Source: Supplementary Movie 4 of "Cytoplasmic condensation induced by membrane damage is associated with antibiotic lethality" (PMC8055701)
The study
The authors follow single Escherichia coli cells by microscopy, alongside bulk culture survival assays, to study how cells respond to bactericidal antibiotics of different classes (aminoglycosides, fluoroquinolones and beta-lactams).

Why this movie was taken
It is a transient-treatment experiment. Wild-type E. coli MG1655 in LB were exposed for about 30 min to kanamycin, an aminoglycoside, at 10x the minimum inhibitory concentration (working MIC 5 µg/mL), inside a microfluidic chamber. The drug was then washed out with flowing drug-free LB, and the movie covers the time afterwards. Single panel, phase contrast only, with no fluorescent marker: intact bacteria look dark on a grey background. The clock at top left is hours:minutes:seconds and runs from 00:00:00 to 06:18:00 over 190 frames, which works out at about 2 min per frame. It is not stated exactly which moment of the washout is clock zero. Scale bar 10 µm.

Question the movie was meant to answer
After a short kanamycin exposure and return to drug-free medium, what happens to individual cells over the following hours, in their growth, shape and phase-contrast appearance?

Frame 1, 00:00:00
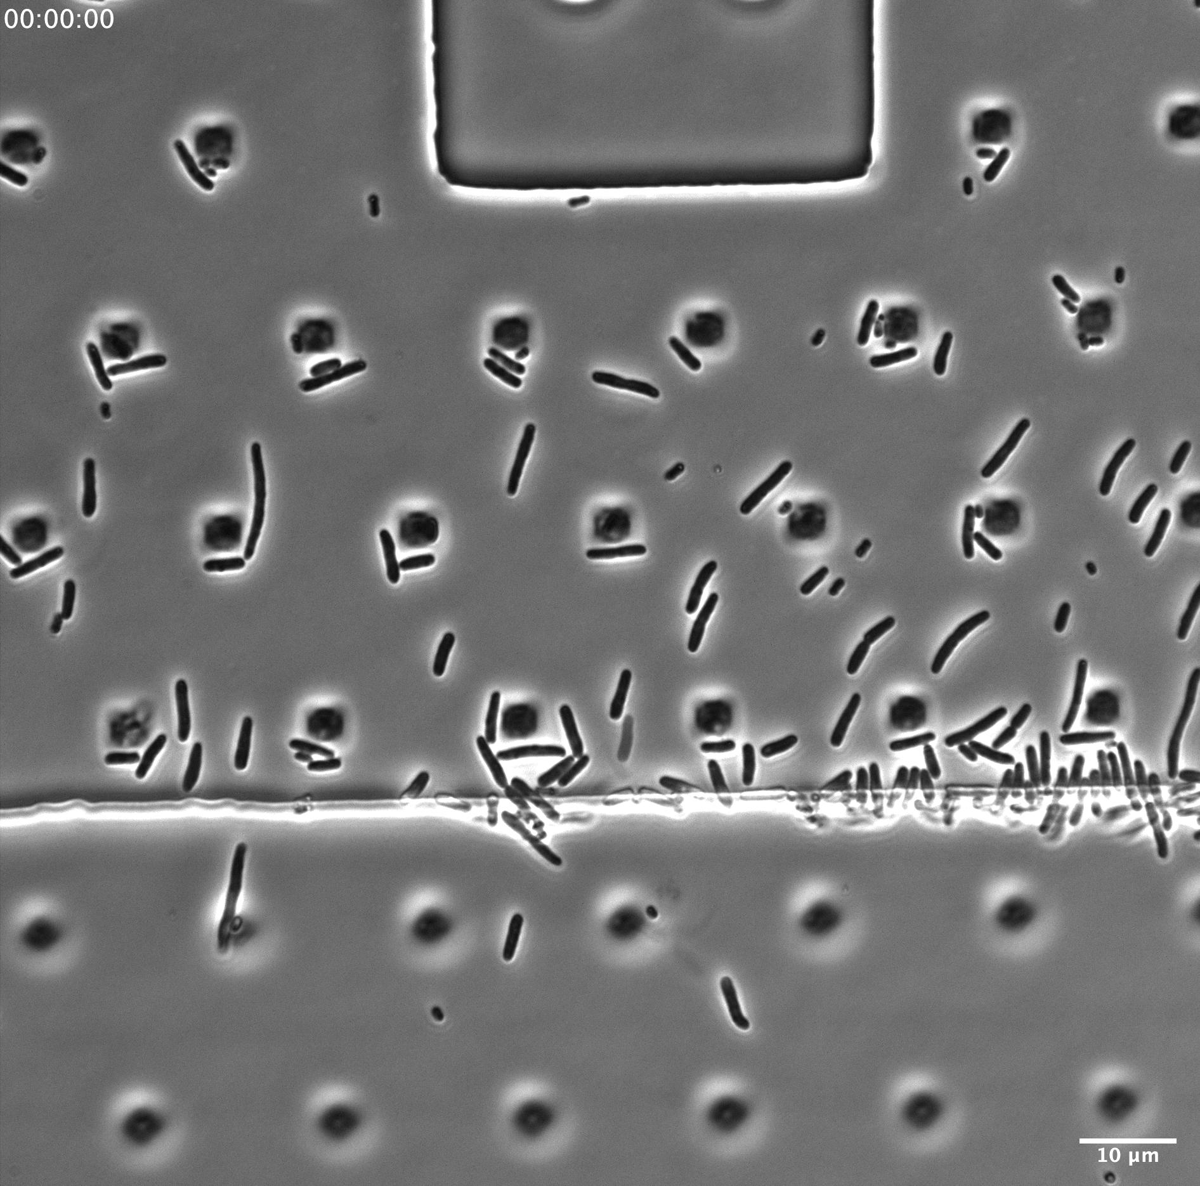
These are wild-type E. coli, rod-shaped cells whose envelope holds a crowded, protein-rich cytoplasm. In phase contrast that dense contents makes an intact cell dark, so darkness here reports retained dry mass, not viability. In rich LB, such cells normally elongate by inserting new wall along their sides, divide at midcell and double in roughly 20-30 minutes at 37 °C. Kanamycin is known to bind the 30S ribosomal subunit, causing mistranslation and blocking protein synthesis; misfolded membrane proteins can then damage the envelope. Its uptake is usually tied to the membrane potential, although it can enter and inhibit ribosomes without it (PMC7406350). Because it may be retained inside cells, washing the medium need not end its action. The movie asks which cells resume growth, stay arrested or lose their contents.

At clock zero, nearly all cells remain uniformly dark, smooth rods, caught against the chamber's posts and along its height step, so the brief exposure has not caused wholesale lysis. Most are about 4-7 µm long, a few exceed 10 µm, and some are pinched at midcell, having probably been dividing when treated. One rod near the step is already pale, suggesting it has lost cytoplasm. Very short dark bodies may be small cells or fragments. A single frame cannot show whether the dark cells are growing, arrested or dead.

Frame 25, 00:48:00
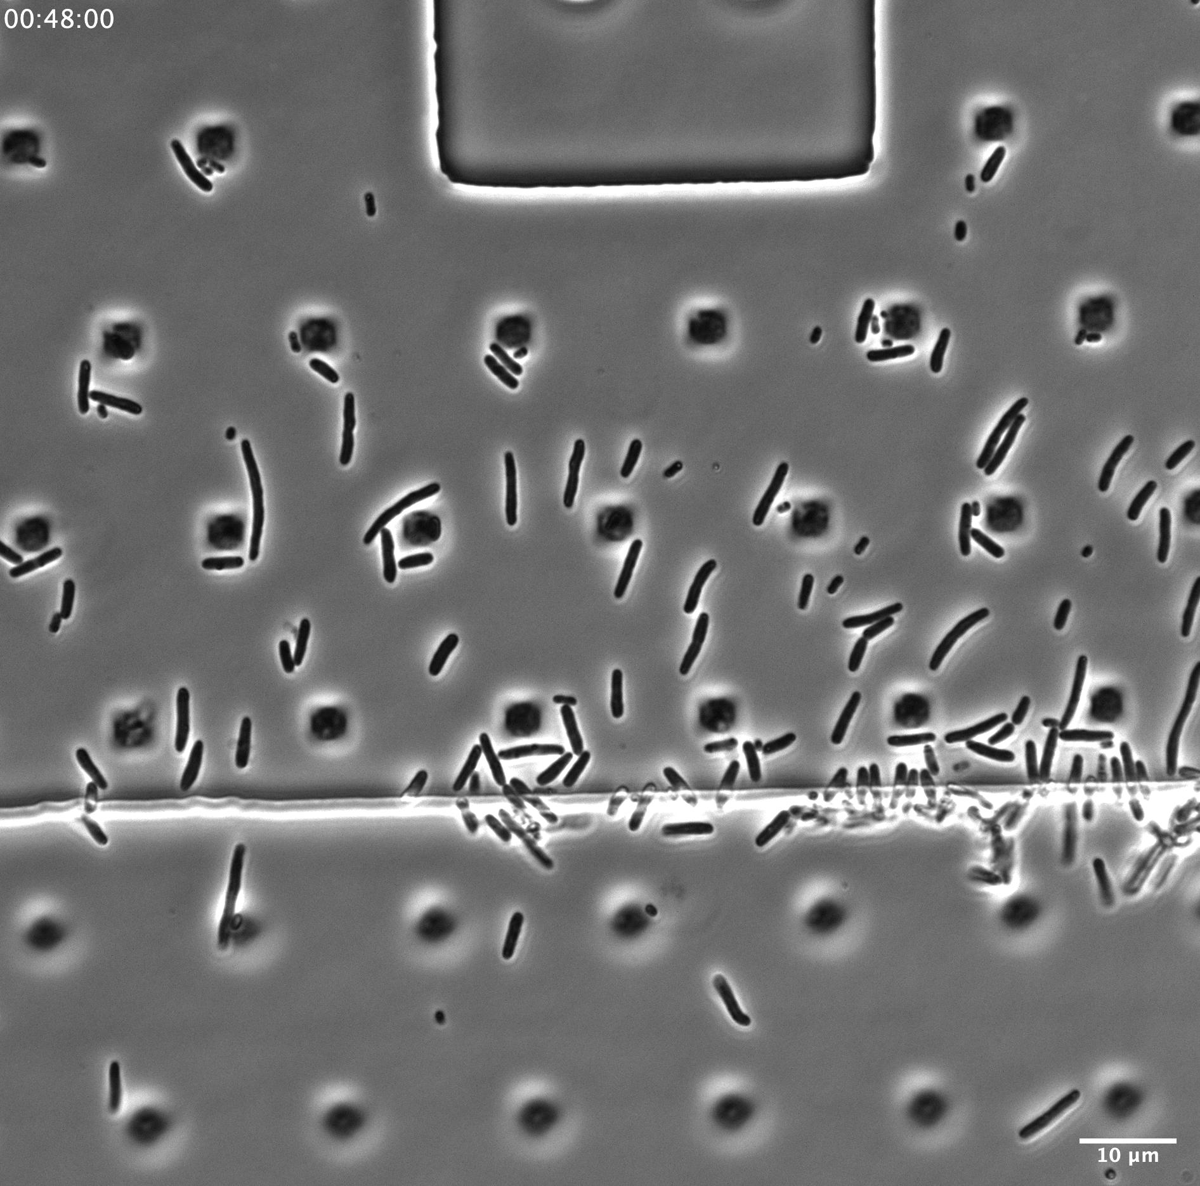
The treated cells are in growth arrest, with their envelopes still holding. Rods that stay in place, such as the long cell lying alongside a post, the curved rod above the step and the isolated rods below it, keep essentially the same length for 48 minutes, when untreated cells in rich LB should have doubled about twice. None of the cells I can follow clearly divides, and the pinched ones stay pinched. Extra cells among the posts and below the step arrive with the flow, while others swing or are swept away, so changing numbers do not mean proliferation.

Kanamycin probably remains inside and on the ribosomes, starving elongation and division of new proteins. Nearly all cells stay dark, so they have kept their dense cytoplasm, though this cannot separate reversible arrest from death. One rod under a post near the step looks somewhat greyer, possibly an early loss of contents. The original pale rod has gone, probably washed away.

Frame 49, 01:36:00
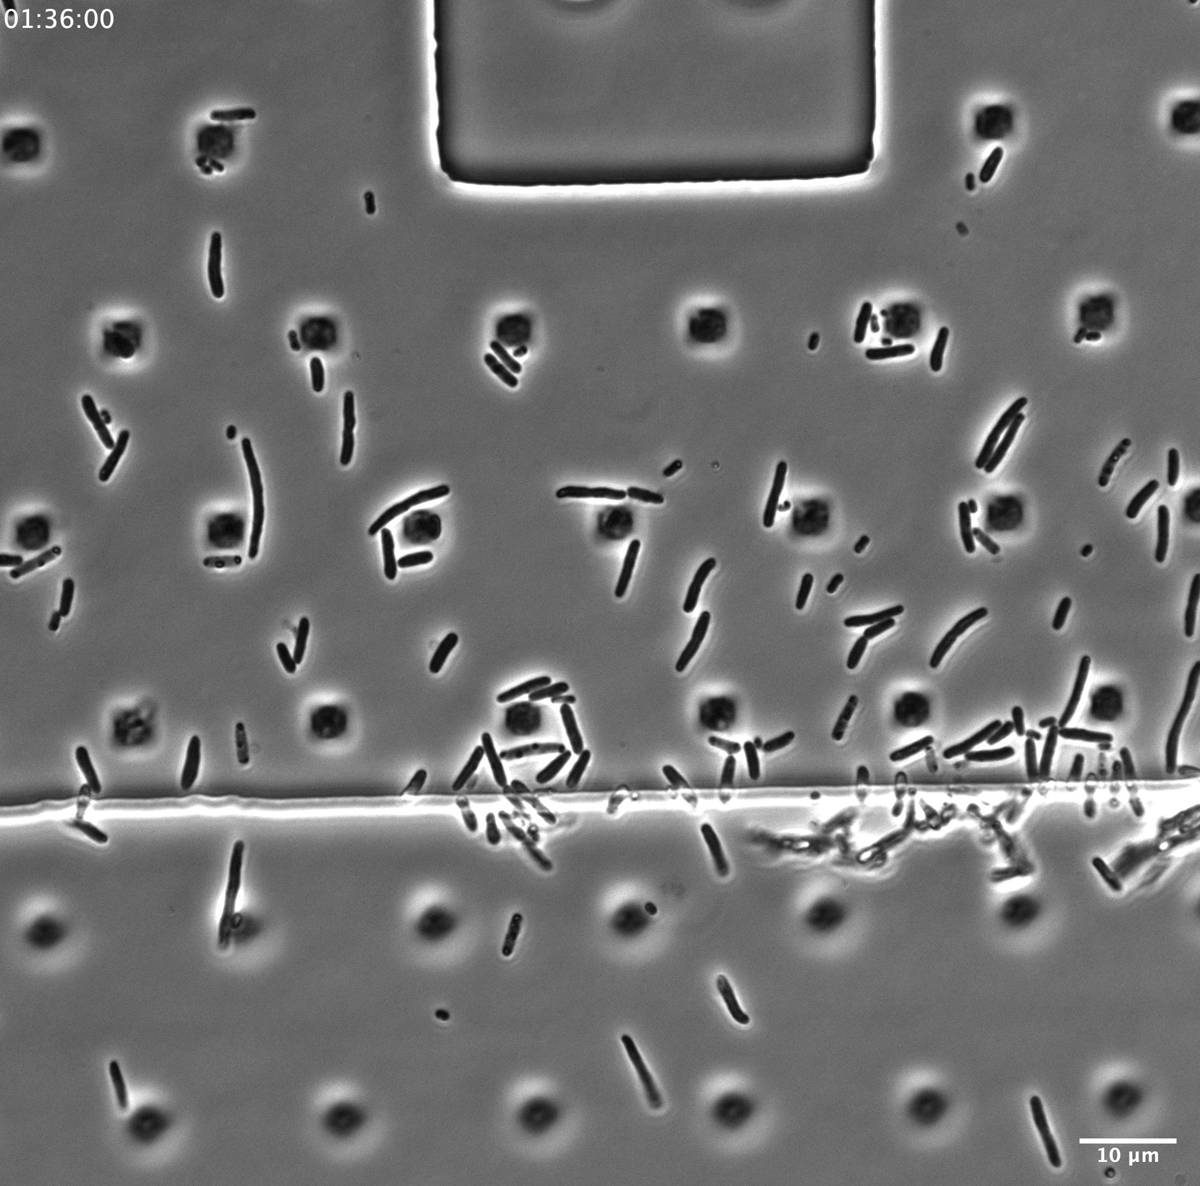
A subset of the arrested cells is now losing dense cytoplasm, one cell at a time, while the rod-shaped wall persists. Three go almost together, uneven by about 01:00 and mottled by 01:12: the short upright rod beside the left-hand post above the step, the rod beneath the long cell's post, and a slanted rod farther along the step. By 01:36 an isolated rod below the step and one farther up the chamber have followed. Each turns paler with discrete spots but keeps its outline.

Some cells also extrude a faint round body, about 1.3 µm across. One swells from the side of the upright rod as it pales, and another appears by 01:36 beside an isolated rod above the step that is still dark. These are probably membrane blebs pushed through a local gap in the wall, so the wall keeps the shape without being everywhere intact. This fits leakage through a damaged membrane as the remaining contents condense, probably driven by mistranslated membrane proteins, although phase contrast cannot identify spots or blebs. Several affected rods shorten by up to a fifth, possibly from lost turgor.

Most neighbours stay dark and unchanged in length. One short isolated rod to the right of the curved rod differs: it has crept from 3.3 to 3.8 µm, a possible first sign of recovery.

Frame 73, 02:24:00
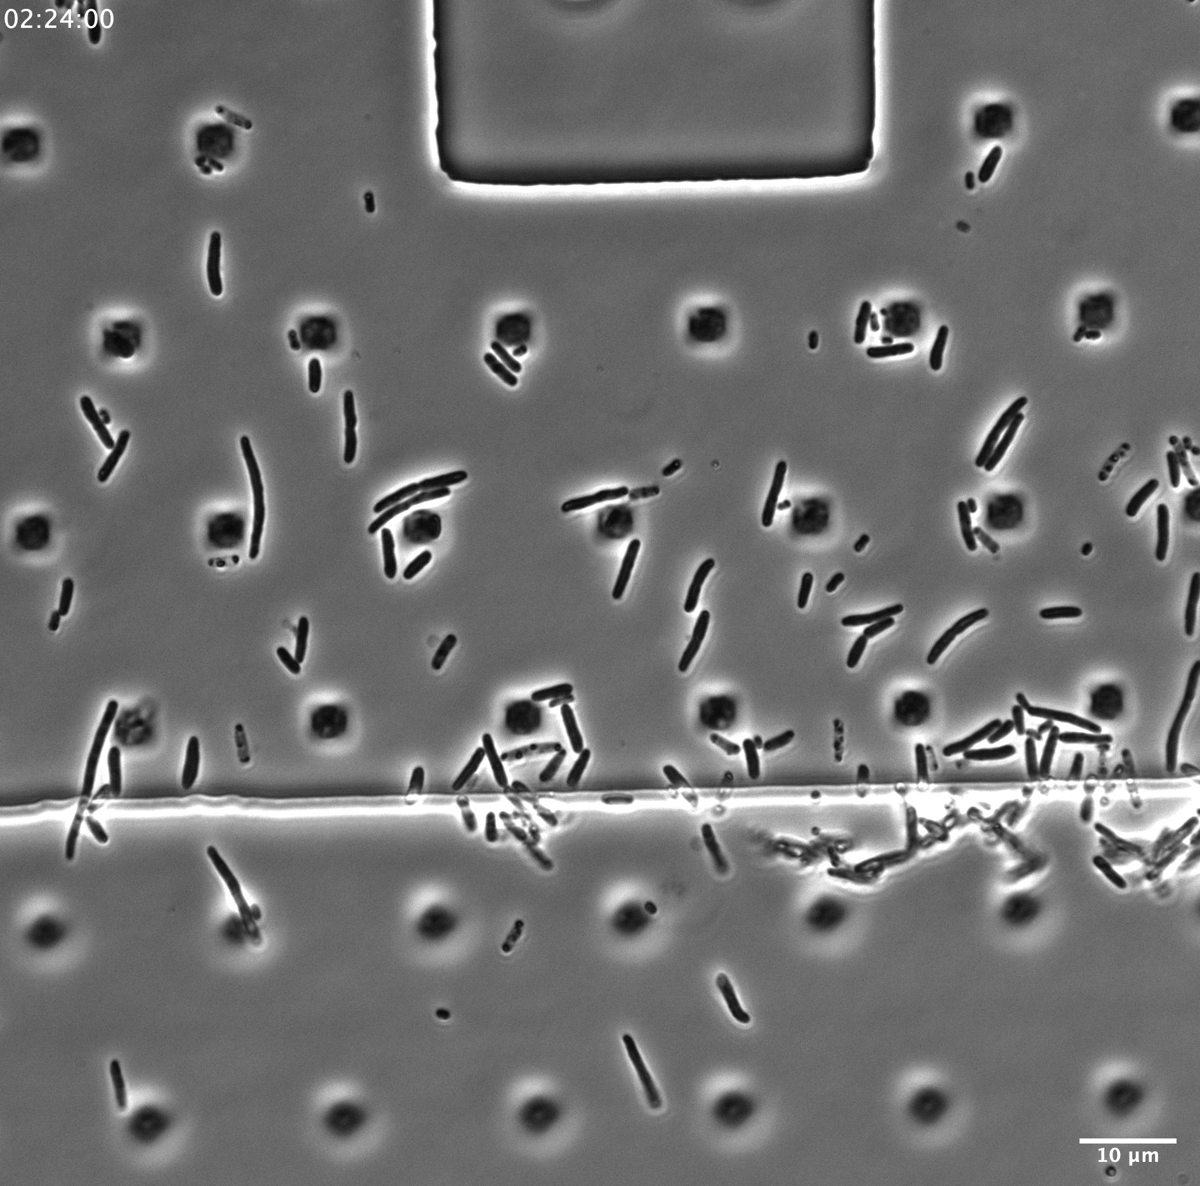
Delayed loss of cytoplasm is spreading through the arrested cells, but one exposed cell is recovering growth. The short isolated rod to the right of the curved rod, in view since clock zero, has lengthened from 3.8 to 4.6 µm in this interval, a gain of about 40% since the start, while staying dark. Its slow, quickening elongation suggests that translation and wall synthesis are returning after a long lag, perhaps because it took up less drug or was damaged less.

Elsewhere the rod on the uppermost left post and the short rod beside the horizontal cell on a mid-chamber post have become pale and mottled. The isolated short rod above the step turns patchy from about 02:18, well after the faint bleb appeared beside it, so a membrane can be breached locally long before the cell body loses its density. In other aminoglycoside-treated E. coli, single cells take up a membrane-impermeant dye in large bursts, after signs of disturbed ion balance (PMC7406350), so loss of density may lag the lethal injury.

Affected cells stay rod-shaped, some clearly shorter, and none regains its darkness. The long, curved and paired rods remain dark and unchanged in length: translation is probably still impaired, but their viability is unresolved. Long rods appearing suddenly at posts and the step arrived with the flow.

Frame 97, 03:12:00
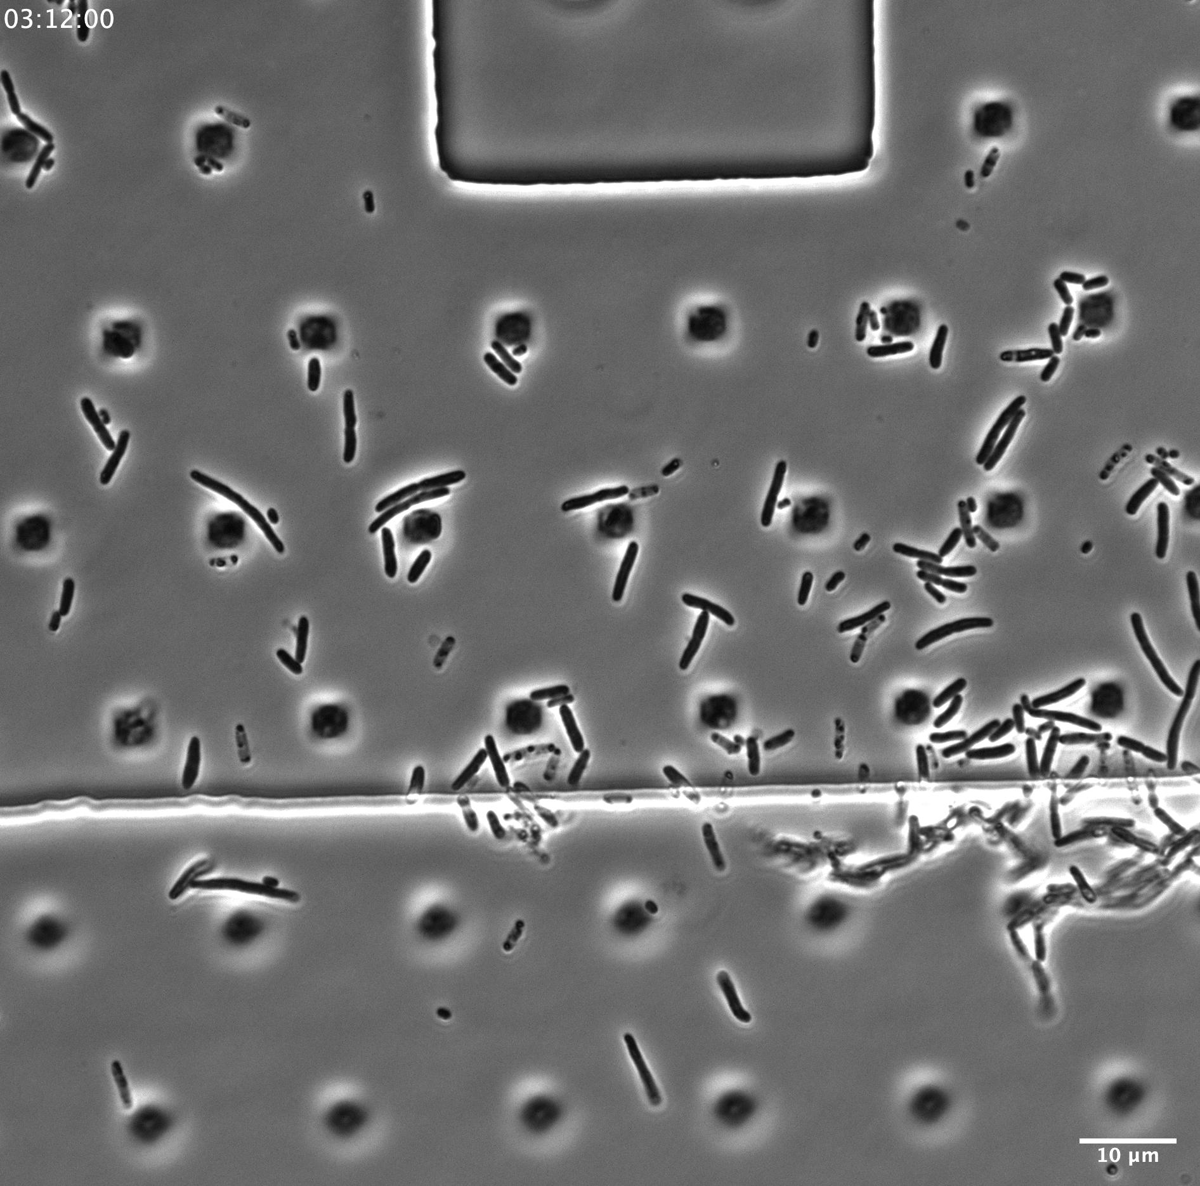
Regrowth and death are now running side by side. The short rod that was slowly recovering lengthens from 4.6 to 5.9 µm by 02:48, then shifts toward the step at 02:54. A rod of that length, pinched at midcell, appears at the post below in the next frame and is two rods by 03:06, probably the same cell dividing. A rod that arrived beside the upper right post also elongates and pinches in two by 03:00. This is the pattern expected once ribosomes are again making wall and division proteins.

Loss of cytoplasm continues among the rest. In the trio above the step, the lower rod is dark at 02:40, patchy by 02:48 and clearly spotted by 02:56, while the rod touching it stays dark in the same medium. By 03:12 the rod under the upper right post and a rod in the cluster at the central post are mottled as well. That neighbours differ suggests each cell's own burden of retained drug or membrane damage sets the timing.

The long and curved rods keep their length and darkness. Two groups of dark, normal-length rods are swept in together at 03:06 and snag beside right-hand posts, and the tangle below the step lengthens by some mix of growth and capture. Their grouping suggests sisters that have already been dividing upstream.

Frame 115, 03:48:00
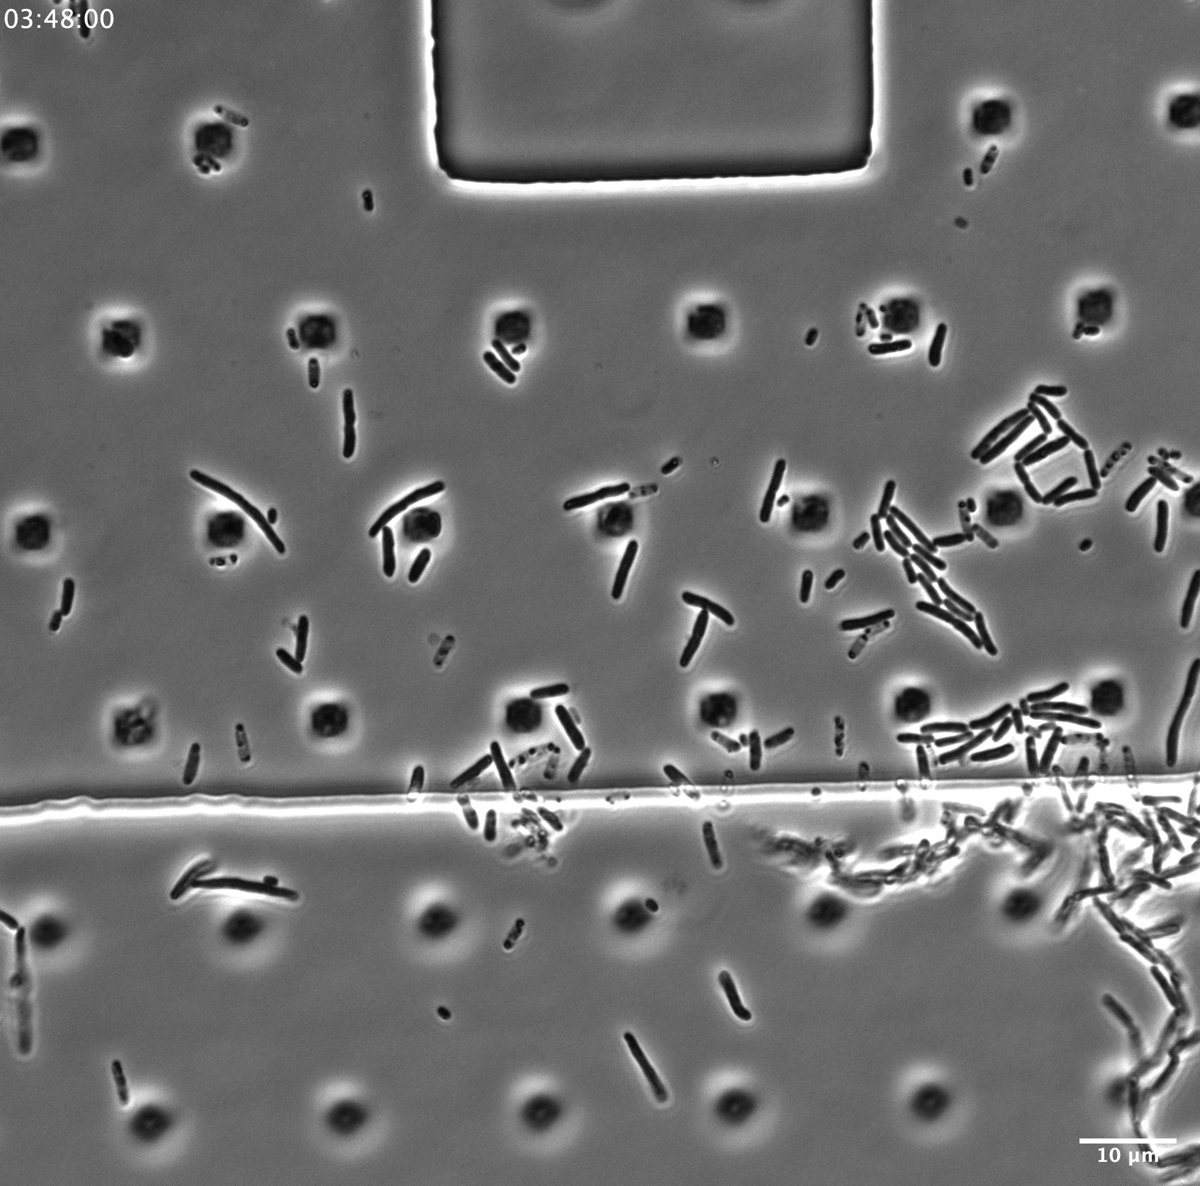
Two fates now separate clearly: some cells are dividing while the original arrested population keeps failing. In the group that snagged at the central right post, rods elongate, pinch and split from frame to frame, with dark area growing at a rate that would double in about 30 minutes, near normal for rich LB. The chain at the upper right post goes from about 7 to 12 rods by 03:32 without visible additions, before flow sweeps it onto the paired rods. A rod arriving between them also elongates and divides by 03:30. These cells have evidently restored protein synthesis and wall growth; since they came in by flow, their exact drug exposure is unknown.

The original curved rod is a useful contrast. It is drawn against the growing group from 03:24, yet keeps its roughly 9.5 µm length, so neither fresh medium nor contact with growing cells restarts it.

Among the originally arrested cells, the short rod beneath the second post from the left in the row below the block and the rod just above the left part of the step both turn greyer and patchy, the latter also shortening, as expected if a failed membrane releases solutes and turgor. The isolated rods below the step that were still dark stay dark and the same length.

